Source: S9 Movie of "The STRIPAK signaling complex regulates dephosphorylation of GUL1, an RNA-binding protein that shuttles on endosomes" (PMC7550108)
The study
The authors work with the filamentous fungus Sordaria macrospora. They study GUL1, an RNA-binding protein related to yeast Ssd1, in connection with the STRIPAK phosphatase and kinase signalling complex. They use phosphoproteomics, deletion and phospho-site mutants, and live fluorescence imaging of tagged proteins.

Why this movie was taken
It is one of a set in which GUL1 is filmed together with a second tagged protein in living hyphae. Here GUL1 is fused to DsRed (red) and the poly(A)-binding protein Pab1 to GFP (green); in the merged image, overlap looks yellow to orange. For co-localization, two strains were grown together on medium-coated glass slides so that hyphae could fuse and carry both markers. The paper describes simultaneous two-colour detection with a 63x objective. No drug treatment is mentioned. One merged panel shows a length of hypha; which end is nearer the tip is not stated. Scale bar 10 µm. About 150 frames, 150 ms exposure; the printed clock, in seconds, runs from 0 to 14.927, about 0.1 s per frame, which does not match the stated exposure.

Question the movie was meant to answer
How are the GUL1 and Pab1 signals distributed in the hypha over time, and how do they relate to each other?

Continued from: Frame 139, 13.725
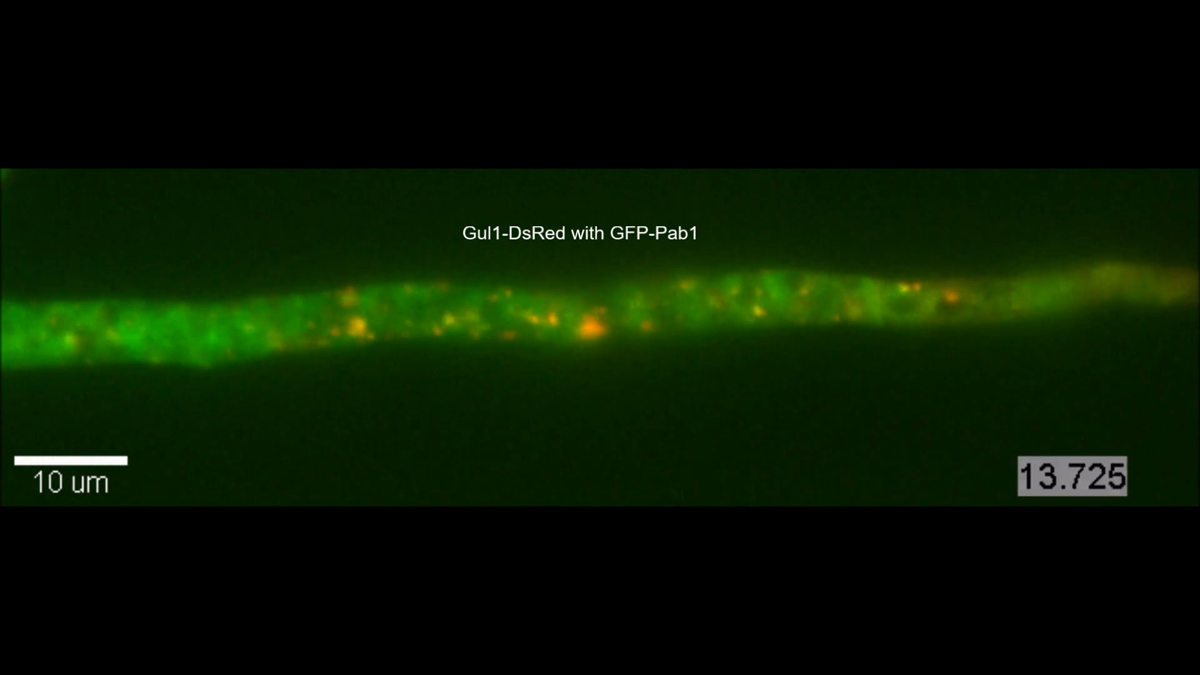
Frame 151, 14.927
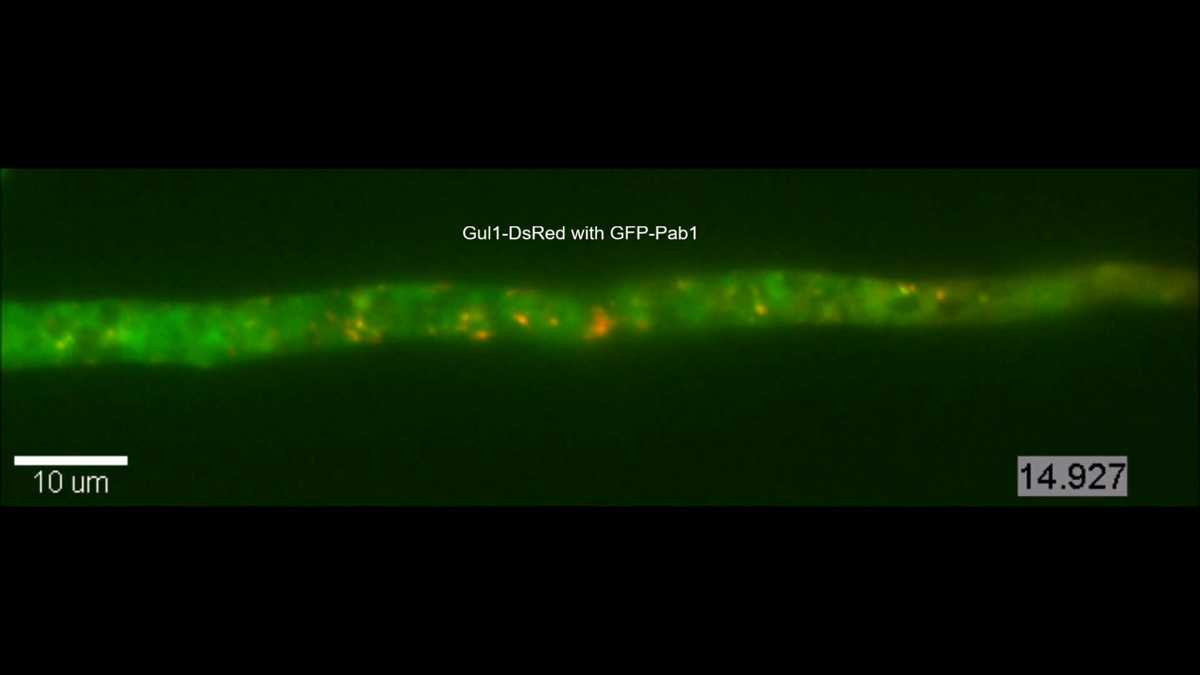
The hypha keeps sorting mixed particles in both directions. Along the lower edge, a GUL1-rich particle runs fairly steadily about 2.2 µm away from the joint mass, at close to 2 µm/s. It ends brighter beside a group of mixed spots, probably joining other cargo there. The released particle's approach to its neighbour was temporary: they spread from about 1.7 to 3 µm apart by 14.3 s, before the released one drifts partly back. It keeps clear Pab1 signal while its neighbour looks more GUL1-rich, so they are probably separate bodies. At the upper edge, two spots also meet, then stretch into a streak.

The mass creeps about 0.8 µm farther from the released particle and changes from rounded to elongated across the hypha, again fitting loosely tethered parts, though focus may contribute. Over 15 s, most GUL1 particles carry a local Pab1 peak, but in widely varying amounts, and the two signals follow the same paths through runs, pauses and reversals. Motor-driven transport of shared particles explains this best; stable binding of the two proteins remains unproven.

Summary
The hypha is a shared tube of cytoplasm in which most Pab1, reporting the bulk mRNA pool, is spread diffusely, while GUL1 stands out in small particles. From 0 to 3.4 s, GUL1-rich and mixed particles run both ways at about 2 to 2.7 µm/s and pause, while the brightest edge particle and the Pab1-poor rounded spaces stay nearly in place. From 3.4 to 4.9 s, parts of the bright cluster leave in opposite directions, its GUL1-dominated part meets mixed spots in the Pab1-poor gap, and the waiting edge particle sets off near 4.2 s. By 6.0 s another GUL1 spot has crossed the gap. The joint mass persists near the gap to the end: a bud leaves by 8.4 s and is drawn back by 10.8 s, and an arm pulls free by 13.7 s. Many spots brighten together by 8.9 s because DsRed rises along the whole hypha, with a small focus change. Opposite runs past stationary neighbours exclude bulk flow and fit individually controlled motors. In the companion movie with the microtubule inhibitor benomyl, GUL1-GFP shows no moving particles, whereas the untreated one shows many. In other fungi, GUL1 traffics on microtubules (PMC10512220) and mRNA-binding proteins ride on endosomes (PMC4148197).

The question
The movie answers much of it. Pab1 is mostly diffuse and GUL1 more particulate. In sampled frames, about 60 to 90% of GUL1 spots carry a local Pab1 peak, against at most 10% at chance positions, but the proportions vary: the cluster at 00.000 and the mass at 06.913 are strongly mixed, while the edge particle at 00.000 is GUL1-dominated and a spot near 10.3 s is Pab1-rich. Moving mixed spots keep both peaks within about 0.1 µm over several micrometres (04.909), so they very probably travel together. Binding remains unproven. GUL1-dominated spots with little Pab1, and Pab1-rich cytoplasm without matching DsRed, argue against bleed-through as the main source of overlap. Colour balance is a poor guide, because DsRed rises and falls by about half or more across the field while GFP does not bleach measurably.

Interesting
First, bright mixed bodies repeatedly gather near one Pab1-poor gap, where the hypha narrows slightly, yet a GUL1 spot passes through it along the cell edge. It could be an open septal pore or an organelle where carriers dock. I have low confidence in its identity, moderate in the gathering. A cell-wall dye and vacuole or nuclear markers would test it.

Second, the mass sheds a bud, takes it back and later loses an arm within seconds, without lasting fusion. It is probably several tethered bodies rather than one condensate or aggregate; moderate confidence. Fast volumetric imaging, Rab5 filmed together with Pab1, and an untagged strain to exclude autofluorescence would help.

Third, particles wait, run and sometimes reverse beside stationary neighbours. Motor switching on microtubules is likely; high confidence for active transport, fairly high for microtubules given the benomyl movie, low for which motors. Kinesin-3 and dynein mutants, and benomyl on this two-colour strain, could show whether Pab1 and GUL1 stop together.

